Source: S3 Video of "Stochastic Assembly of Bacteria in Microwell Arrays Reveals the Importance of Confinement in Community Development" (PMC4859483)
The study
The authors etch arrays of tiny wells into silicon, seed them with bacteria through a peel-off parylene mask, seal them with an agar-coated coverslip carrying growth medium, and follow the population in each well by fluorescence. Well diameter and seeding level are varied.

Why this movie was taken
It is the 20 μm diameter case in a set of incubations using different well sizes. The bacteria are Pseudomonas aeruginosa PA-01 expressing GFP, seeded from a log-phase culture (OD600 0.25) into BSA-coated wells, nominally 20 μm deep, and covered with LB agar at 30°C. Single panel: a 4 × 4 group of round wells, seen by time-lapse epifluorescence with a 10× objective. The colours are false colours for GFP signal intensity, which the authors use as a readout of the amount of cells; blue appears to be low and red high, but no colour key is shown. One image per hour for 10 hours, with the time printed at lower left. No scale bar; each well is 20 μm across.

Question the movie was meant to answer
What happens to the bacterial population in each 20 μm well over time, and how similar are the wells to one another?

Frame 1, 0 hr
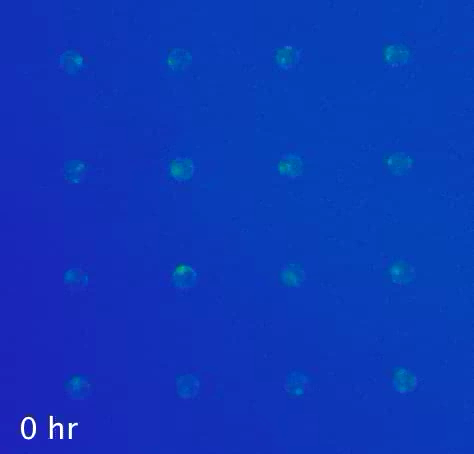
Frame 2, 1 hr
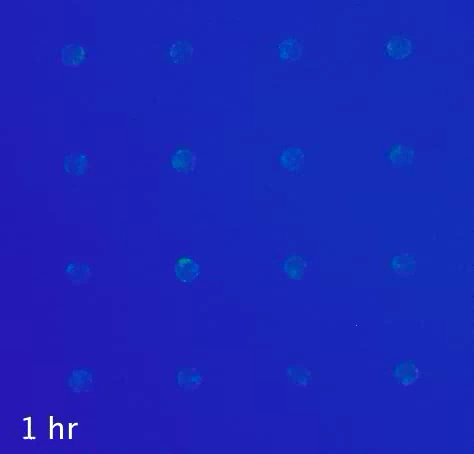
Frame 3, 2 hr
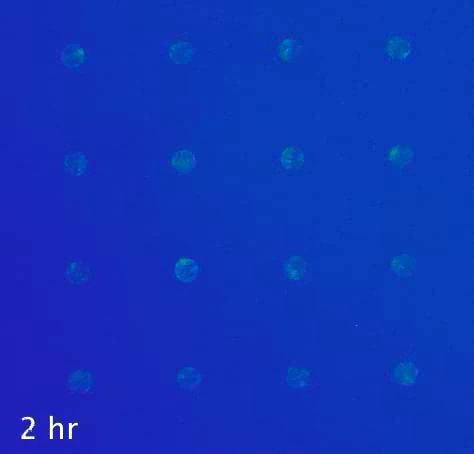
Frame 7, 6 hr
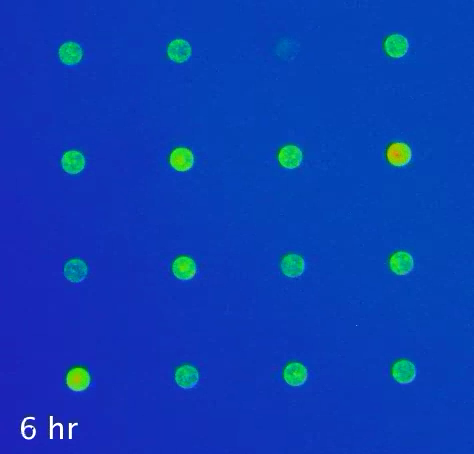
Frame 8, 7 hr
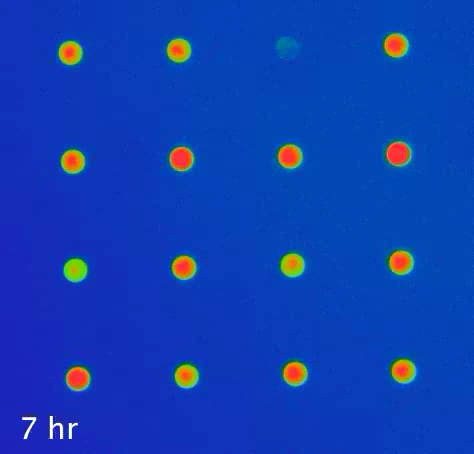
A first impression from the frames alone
One well fades, misses the common rise, then follows the same course about three hours late. Seen: this well looks ordinary at 0 hr, is a barely visible disc at 6 hr, faintly patchy at 7 hr, and at 10 hr centre-peaked and confined, much as slower wells were at 7 hr. No neighbouring sheet touches it. Inference: the later course resembles the others, so the difference lies in when growth began or from how many cells, not in whether the well supports growth. One or a few viable founders, a long single-cell lag, or partial lysis could produce this. An undetected swimmer arriving through the gap is an alternative to regrowth by survivors.

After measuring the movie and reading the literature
One late-growing well, already plotted as an outlier
In one of sixteen tiny wells of bacteria the signal halved over the first four hours and then rose about two and a half hours after its neighbours, and the paper itself draws this well as a red dashed outlier curve.

The fade and delay are real in 1 of 16 wells, and the authors already report them. The third well of the top row begins as an ordinary well, 11th of 16 in signal at 0 h. All wells dim somewhat at first. This one dims most, keeping half its signal at 4 h while the other 15 keep 73% or more. That ranking holds in every aperture and position variant measured against 0 h or 1 h and in 13 of 15 against 2 h. At 3 h it is barely distinct. Its neighbours rise from 5 h; it rises clearly only at 7 h, 2.4-2.8 h behind their mean and at least 2.0 h behind the slowest. At 10 h it alone has no sheet of cells around it.

'Follows the same course' is only partly right. The early rise has normal pace, but the later rise is the slowest of the 16 (1.67 h against 1.10-1.38 h), and the paper's curve seems to stop near 0.7 where the others peak above 1.0.

Artefact is unlikely: 15 wells in the same frames share focus, drift and display, and the authors' grey-scale curve agrees.

The cause is untested. No viable founder count, single-cell lag or label for immigrants exists here. I lean (about 50%) to few growing cells in a normally seeded well, the rest losing GFP, because of the deep fade, the drying step and the authors' lysis account for smaller wells. Several results cut against a simple version. The delay would need a 15- to 80-fold shortage of growers, which independent seeding cannot produce, so something must have affected that one well as a whole. Starting signal and fade depth do not significantly predict timing. The slow late rise fits poorer local conditions or longer lag, which I put at about 35%. The movie cannot separate the two. An immigrant is unlikely but not excluded.

The one other time-lapse (5 μm wells) has no equally late riser among 32 growing wells.

Figure 5A shows this well dim at 6 and 8 h and plots it as a red dashed 'outlier', dip included. The text puts such wells at 5-10% of 20 μm wells, consistent with 1 of 16 here, and gives no cause. Delay from few founders and variable lag is established elsewhere, for example in Pseudomonas fluorescens droplets. Nothing about the event is new; only its cause remains open.

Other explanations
1. Longer lag or local damage affecting the whole well (drying, poor agar contact), with or without fewer founders; about 35%. For: a 2.75 h time shift fits, and the slower late rise (slowest of 16) fits poorer conditions. Against: early rise is at normal pace, and adjacent wells are on time. The movie cannot separate this from few founders.
2. Cells lost from the well when agar is applied, or escape afterwards; about 7%. For: authors saw cells removed on contact. Against: contact precedes the movie, signal is normal at 0 h and declines gradually.
3. Immigrant; about 5%. For: single swimmers are invisible at 10x, and an arrival in the first hours is not excluded. Against: signal rises by 7-8 h, before sheets appear at 9-10 h, none touching it; authors call background cells mostly immotile.
4. Display, focus, drift or bleaching; under 3%. Against: 15 in-frame controls, aperture and position variants, and the authors' curve agrees. Authors report no significant bleaching.

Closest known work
PMC4859483 (source, opened): nearest. Same well plotted, dip and delay included, and such wells counted. Left as new: nothing about the event; only its cause is open.
PMC10117806 (passages read): Pseudomonas fluorescens in droplets; lag and its variance fall with inoculum, single-cell lags about 4-12 h. Same: few founders give late, variable populations. Differs: species, droplets, known founders; no fading described in the passages read.
PMC10696051 (passages read): E. coli and S. aureus; spread of time to threshold scales as inoculum to the power minus one half. Same: founder number sets timing. Differs: controlled inocula, not etched wells.
PMC5288827 (abstract only): chance variation in survivors after desiccation; no growth timing in microwells in the abstract.

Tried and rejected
Hue-only intensity read wrongly because saturated red wraps in hue; replaced by a palette path.
My first statement that the well grows at nearly the usual rate: kept only for the early rise; the late rise is the slowest of 16.
Chance seeding (Poisson) as the cause: rejected.
Starting signal or fade depth as predictor of timing: neither significant. Among the other 15, signal at 4 h correlates with 6 h signal (0.55, p = 0.03) and at 5 h strongly (0.85), once growth has begun.
Equally late well in S5: none of 32 growers.
S4: the well in the same grid position is dimmest of 16 (0.515 against 0.53-0.66), but nothing shows it is the same array; not used.

